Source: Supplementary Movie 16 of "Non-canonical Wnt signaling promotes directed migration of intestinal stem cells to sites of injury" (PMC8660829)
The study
The authors image living, dissected intestines of adult female Drosophila ex vivo and study how intestinal stem cells (ISCs) behave after damage, either gut infection or a local laser wound, and which signals are involved.

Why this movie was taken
It belongs to a drug test on laser-wounded guts. The intestine was treated with LGK974 (1 µM, from 30 min before imaging and throughout), a porcupine inhibitor that blocks release of Wnt ligands; DMSO-treated guts are the comparison and are not shown here. One greyscale panel, two-photon microscopy of the posterior midgut (R4 region). ISCs should carry a cytoplasmic fluorescent protein (GFP/YFP), as in the related ablation movies; this movie's own description was not available. The laser wound is about 30 µm across; no label marks it in the frames. Images are 10 min apart; the printed clock (hours:minutes:seconds) runs from 00:10:00 to 02:50:00 in the usable frames. No scale is stated for this movie; related ablation movies are 137 µm wide.

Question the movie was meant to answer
How do the shape and position of ISCs around a laser wound behave over time when Wnt release is blocked?

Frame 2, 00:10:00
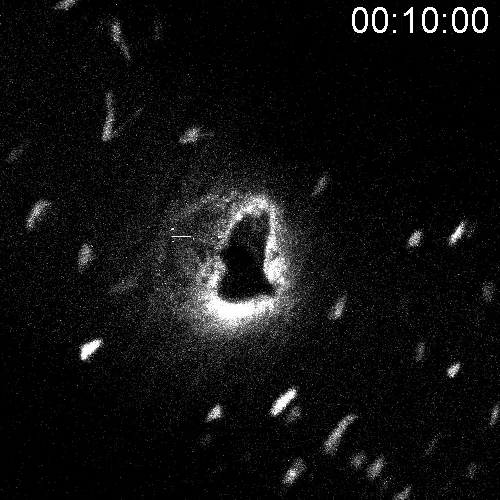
The posterior midgut is a single-layered epithelium of large absorptive enterocytes with scattered enteroendocrine cells, and it is renewed by small stem cells lodged basally, next to the basement membrane and visceral muscle. ISCs normally replace lost cells by dividing and passing daughters through an enteroblast stage. Damage raises their activity through stress and growth signals, including Wnt (Wg) from enteroblasts (PMC5867859). Porcupine must add a lipid to Wnt before it can be secreted, so LGK974 should silence Wnt sent between cells while leaving the wound itself intact. The test is whether ISCs can still change shape, extend protrusions or move toward damage without that signal.

By 10 min the laser has destroyed a patch of epithelium, leaving a dark, signal-free core. In the intact gut at 00:00 four presumed ISCs lay in this area. One falls inside the core and three under the bright rim, and none can be made out now, so the wound has probably killed stem cells as well as enterocytes. The rim is probably autofluorescent burned tissue, perhaps with fluorescent protein spilled from broken ISCs, and it could hide survivors. Cells far to either side have been drawn inward, most by about 3-6 µm if the field is 137 µm wide, which suggests that the explant contracted rather than that cells migrated.

Outside the rim, the presumed ISCs are mostly compact ovals or short spindles, many sharing one oblique axis instead of pointing at the wound. A few bear thin processes. The forked cell far from the damage had both of its own before the wound, so a protrusion alone is not evidence of a wound response.

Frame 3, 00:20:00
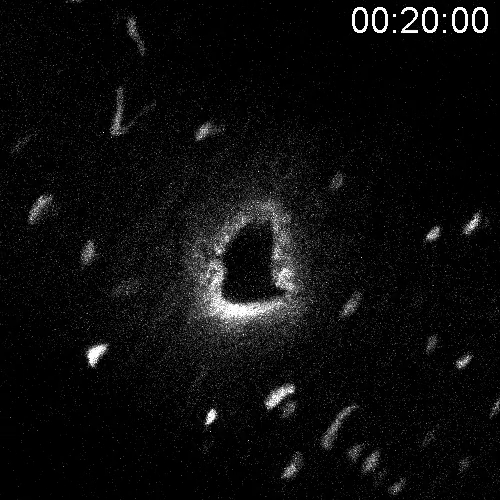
The gut has mostly shifted as tissue over these 10 min, and there is no collective stem cell movement toward the wound. Presumed ISCs above and to the right of the damage travel together, away from it on the right side, while most of those below shift slightly the other way. Such a graded, shared displacement suggests shear or rotation of the whole epithelium, probably from visceral muscle contraction or settling of the explant, rather than independent migration.

Real shape changes are few. The bright ISC to the lower left goes from oval to wedge-shaped, and one below the wound becomes more compact, while the distant forked cell keeps both processes. Tilting or a focus change could explain part of this, so early remodelling under LGK974 remains only a possibility.

The wound stays open. Its narrow upper end is blunter and the rim is dimmer, probably because debris is dispersing or bleaching; neither shows that enterocytes have begun closing the gap.

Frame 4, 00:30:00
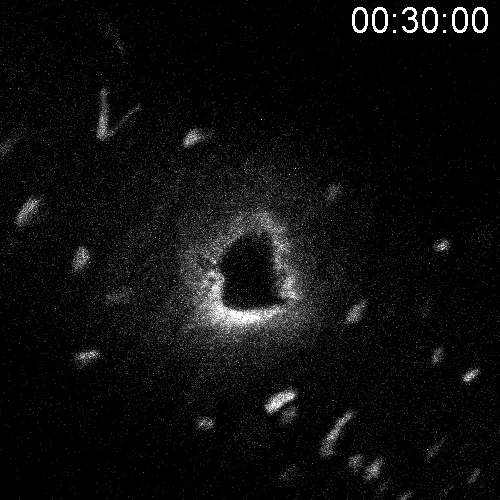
The epithelium is still deforming as a sheet, and no stem cell is clearly heading for the damage. Presumed ISCs on the left, together with the one above the wound, slide further left, while those on the right slide slightly right and downward. Most of those below share the wound's own slight downward drift. The tissue therefore seems to be stretching by a few per cent along one axis with some shear, probably from visceral muscle or settling of the explant.

The wedge-shaped ISC to the lower left is now a dimmer, narrower spindle, and the compact one below the wound is dimmer and blunter. Several peripheral cells also fade or disappear, so tilt and focal drift explain these changes better than remodelling, weakening that earlier possibility. The forked cell keeps both processes as it is carried along, so LGK974 has not collapsed existing protrusions.

The wound core is slightly shorter but no narrower, which fits deformation better than closure. This is still too early to judge the effect of blocking Wnt release.

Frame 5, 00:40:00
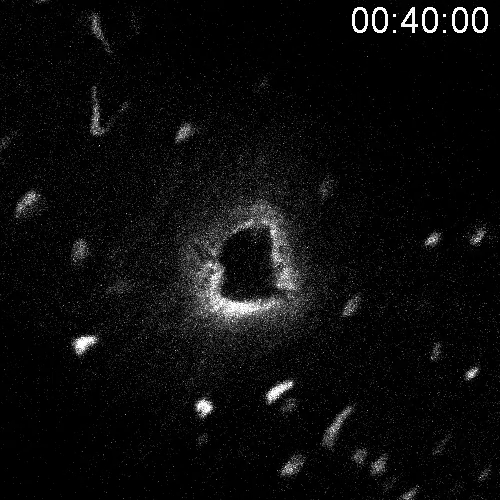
The epithelium is still moving mainly as a sheet, and LGK974-treated stem cells show no coordinated approach to the wound. The whole field drifts upward along with the wound. Presumed ISCs above the damage also slide left and those at the lower right slide slightly right, which fits continuing shear or rotation, probably from visceral muscle or settling of the explant.

The lower-left ISC is bright and wedge-shaped again, as at 20 min, while several cells reappear at the periphery. This reversal strengthens the case for changing focus rather than remodelling. The compact ISC below the wound is brighter and rounder, and it rises more than its neighbours, ending slightly closer to the damage. Because it brightened at the same time, tilt could explain this, so it is one cell to follow rather than evidence of migration.

The forked ISC keeps both processes, though the shorter one is fainter. The wound's upper end is broader and its core nearly as large, so the gap is changing shape without clear closure.

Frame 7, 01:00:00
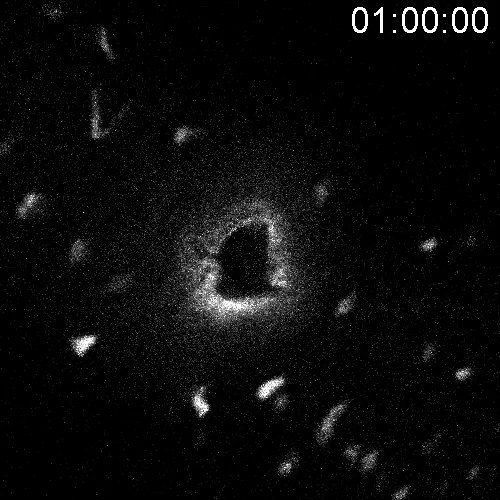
The epithelium is now being drawn together slightly, reversing the earlier stretch. Presumed ISCs to the right of the wound slide left more than the wound itself, while those on the left barely move. They end a little closer to the damage, but this graded, shared shift fits muscle contraction or relaxation of the explant better than migration of individual cells.

The clearest shape change is in the ISC followed below the wound, which goes from round to an elongated, bent cell with a short extension pointing upward, roughly wound-side. Its body mostly keeps pace with the wound. It faded midway together with the lower-left ISC, so refocusing may have exposed a process that was already there. The ISC above the wound shows a short, faint process running sideways past the damage, but it already had one at 00:10, so this is not a new response. Some shape plasticity may therefore persist under LGK974, resting mainly on the followed cell and without a shared direction.

The lower-left ISC is again wedge-shaped and the distant cell still forked. The wound remains open, with no definite closure.

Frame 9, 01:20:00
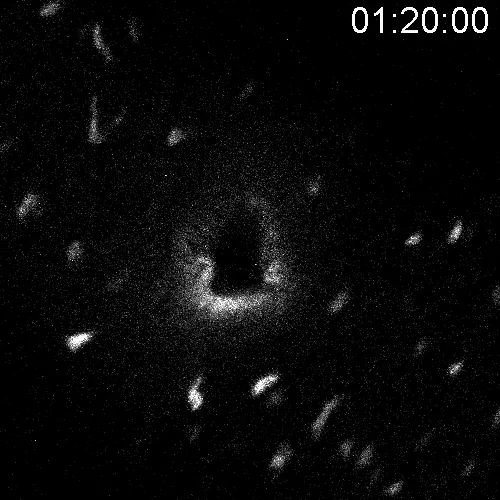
Two presumed ISCs are now extending wound-facing tips, so some protrusive activity apparently persists under LGK974. The cell followed below the wound lengthens its upward process over both 10 min steps while its body stays compact. The lower-left ISC narrows from a broad wedge to a point directed roughly at the damage. Both cells stay bright throughout, so focus alone is a weaker explanation than before, although tilt remains possible and the lower-left tip also follows the tissue's shared oblique axis.

Their bodies are not clearly migrating: the ISCs below and to the right drift up and left together, as expected of tissue movement. The ISC above the wound loses its faint sideways process, and the forked cell keeps both of its own.

Fading of the upper wound rim while other cells come into view suggests changing depth, so the core's taller outline shows neither wound enlargement nor closure.

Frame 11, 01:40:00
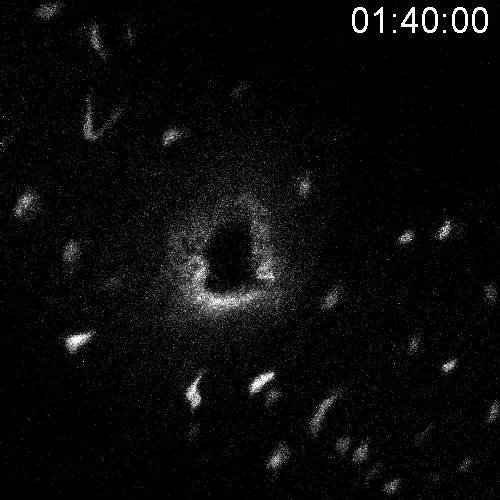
The ISC followed below the wound keeps its wound-facing process and extends it a little further. At the midpoint the process is a short, straight taper, and by 01:40 it is longer, thinner and slanted toward the damage, while the body shifts only slightly with its neighbours. Persistence over several frames favours real, probably actin-driven, protrusion over a focus artefact, so LGK974 has not abolished it. Translocation of the cell body is not evident.

The response remains uneven. The lower-left ISC holds its wedge without advancing, and the brightest cell below the wound only straightens along the tissue axis. The distant forked cell's fainter arm becomes clearer, a reminder that processes are not confined to the wound edge.

Presumed ISCs on the right and the wound slide left together, while those on the left move less, so continued tissue compression explains the changed spacing. The wound core looks shorter and rounder on top but no narrower at its base, and with its upper rim hazy this is not convincing closure.

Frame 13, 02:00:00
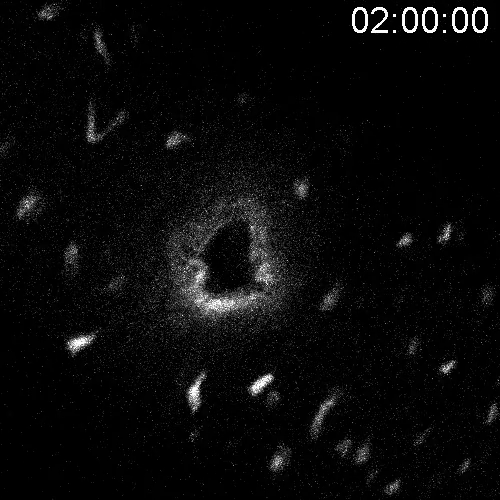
The stem cells have settled into a phase of small shape adjustments, with protrusion toward the wound no longer advancing. In the ISC followed below the wound, the tip stays about level with the previous frame while the thin process thickens at its base and the rounded body narrows, giving a smoother spindle. Cytoplasm may be flowing into the process, which can precede movement of the cell body, but the body has not moved forward, so slight tilt remains possible.

The lower-left ISC holds its wedge and fine tip, and the bright ISC beside the followed cell stays a rod along the tissue axis. Presumed ISCs on the left shift slightly right and several on the right shift slightly left, so mild tissue compression continues. Dimming and recovery of the forked cell's arm and some peripheral cells again points to focus.

The core's upper end is more pointed but its base barely narrows, so the earlier shortening did not progress to closure. Under LGK974, ISCs keep their processes without visibly migrating.

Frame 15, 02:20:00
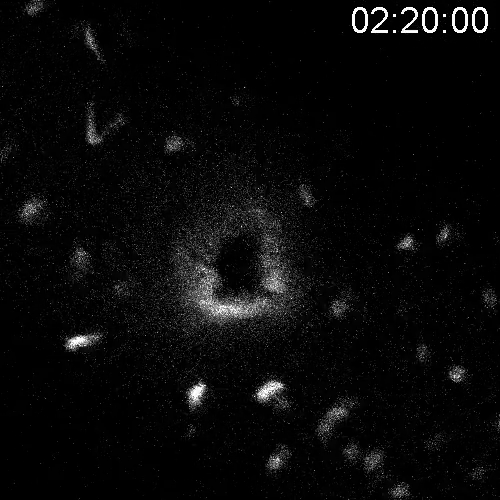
The followed stem cell loses its visible wound-facing process without its body advancing, so the earlier suggestion that cytoplasm flowing into the process might precede movement is not supported. The process is a little shorter but still thin and tapered at 02:10, and only a compact oval remains at 02:20. Measured from the body centre, the cell's reach falls in two steps, from about 7 to 6 to 4 µm if the field is 137 µm wide. Stepwise shortening in a cell whose body stays bright favours retraction. However, many presumed ISCs, especially on the right, blur or round up in the last step, so a change in depth or tilt probably contributes and could hide a thin process.

The lower-left ISC behaves differently: it dims by about a third at 02:10, then returns bright with a longer, flatter wedge whose tip extends sideways rather than more directly at the wound. Because it dimmed in between, tilt or focus is as likely as shape plasticity, and there is no common wound-directed response.

The wound and many cells to its right shift right and slightly down, while the bright cells below and to the lower left move less, consistent with renewed shear of the explant. The wound core looks smaller, but its edge blurs at the same time, so closure is not established.

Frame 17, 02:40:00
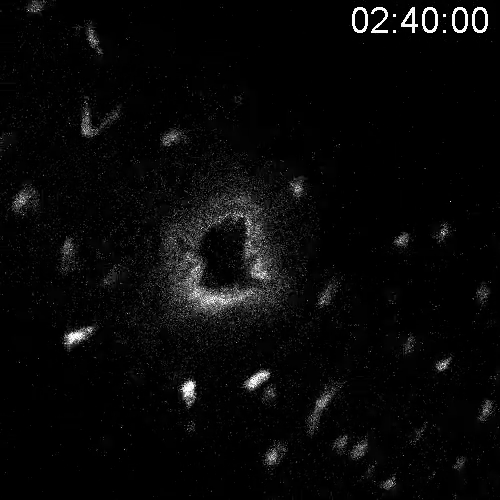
The stem cells are recovering their spindle shapes without approaching the wound, which suggests that much of the rounding at 02:20 was optical. Several presumed ISCs on the right sharpen within 10 min into spindles along the tissue axis, and the wound edge becomes crisp around a taller core. The apparently smaller core was therefore not closure.

The followed ISC does not regain its wound-facing process even as its surroundings refocus, which strengthens the case for real retraction. By 02:40 it is broad on the wound side and tapers away from it, so its polarity may have changed, although tilt is possible. The lower-left ISC's tip swings back toward the damage, weakening the earlier idea of sideways extension.

The bright rod-shaped ISC separates visually from a faint round neighbour, but differing depth explains this better than division. Most cells shift up and left with the wound, by unequal amounts, reversing the previous shear. Under LGK974, individual shapes vary while net migration remains undetectable.

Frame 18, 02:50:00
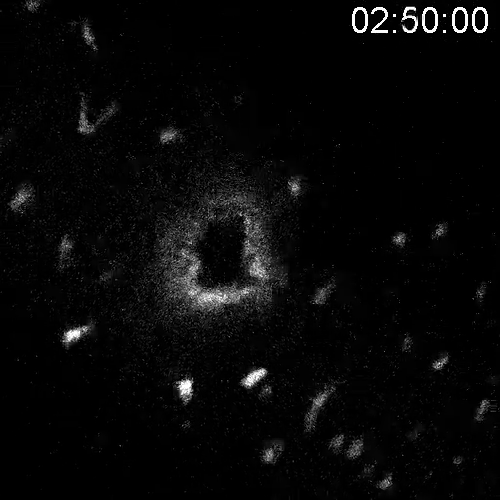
The stem cells end the sequence almost where the previous frame left them: presumed ISCs and the wound drift together, slightly up and left, by similar small amounts, so the explant is moving and no cell is closing on the damage. The followed ISC still lacks its wound-facing process and keeps a broad, blunt wound-side end, now a little wider. Its persistence makes retraction more likely, though not certain, and the blunt end could be a rounded cell seen at a tilt. The lower-left ISC holds its wedge, the rod-shaped ISC its axis, and the distant forked cell both arms.

The core remains open at about the same size; its upper rim is only hazier, so neither closure nor enlargement is shown. No ISC has moved into the place of those lost to the laser.

Over the whole movie, one LGK974-treated ISC clearly forms and loses a process, and none shows detectable net migration of its own. In the same study's ablated gut without this drug, several ISCs grow long processes that are still present at 02:40. The weaker response here fits a role for secreted Wnt in sustaining protrusions, but these are single guts, and only the matched DMSO guts could show that Wnt loss is responsible.

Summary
Intestinal stem cells (ISCs) sit basally among the larger enterocytes and replace lost cells. Damage normally activates them through several signals, including Wnts. LGK974 should block Wnt release while leaving other signals available. Four presumed ISCs occupied the target area at 00:00. By 00:10 the wound is open and none of the four can be seen: one was inside the core and three lay under the bright rim. The tissue has drawn in from both sides, and the surrounding ISCs are mostly compact or spindle-shaped and share an oblique axis.

Until 00:40 the explant stretches and shears, and apparent shape changes partly reverse with focus. From 01:00 to 01:40 the ISC followed below the wound extends a thin wound-facing process; the process stops advancing by 02:00, shortens at 02:10 and is no longer visible at 02:20. It stays absent at 02:50, so retraction is likely. The lower-left ISC keeps a changeable wedge.

Over the whole movie, several ISCs below the wound end a few micrometres closer to it, but distant neighbours rise similarly and cells above barely rise. This is best explained by tissue deformation. The wound remains open.

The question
The movie answers this partly. With Wnt release presumably blocked, ISCs near the wound mostly keep compact, wedge or spindle shapes and roughly their starting arrangement (00:10 versus 02:50). A few change shape: the followed ISC is round at 00:40, has a wound-facing process at 01:20, and is compact at 02:20 and 02:50. No cell clearly migrates independently into or alongside the wound. The followed ISC ends about 4 µm closer to the wound centre (if the field is 137 µm wide), and other cells below approach by a similar amount.

In the same study's ablated gut without this drug, several ISCs grow long processes that last to 02:40, so the response here looks weaker. These are single guts, and tilt, focus and tissue deformation limit the shape evidence; the bright rim could hide ISCs. Without the matched DMSO guts, the movie cannot show that LGK974 reduced protrusion or migration, or that Wnt loss is the cause.

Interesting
The followed ISC's process is transient (visible 01:00–02:10), whereas the distant forked cell carries two processes throughout, including before the wound. Its fork is therefore not a wound response. Wnt-independent protrusion might start but fail to stabilise, or the forked cell might be a different cell type or state. I am moderately sure of the difference and unsure of its cause. Live actin and microtubule reporters with an ISC-specific marker, in LGK974 and DMSO guts, would test this.

The rod-shaped ISC and the followed ISC each keep a dimmer neighbour below them at most time points, and both neighbours are already there at 00:00, so they did not arise from division after wounding. Each pair could be an ISC and an enteroblast retaining some fluorescent protein, or two cells at different depths. Confidence is low; z-stacks with Delta and Notch-reporter labels would decide.

The presumed ISC at the wound's upper right leans toward the wound until 00:30, stands nearly upright through the middle of the movie, and leans the opposite way from 02:20 in most frames, against the shared tissue axis. It is only weakly elongated late on, and the strongest lean falls in the blurred 02:20 frame. This may be local reorientation, or only tilt. Confidence is low; three-dimensional tracking with a membrane label and muscle relaxation could separate these.

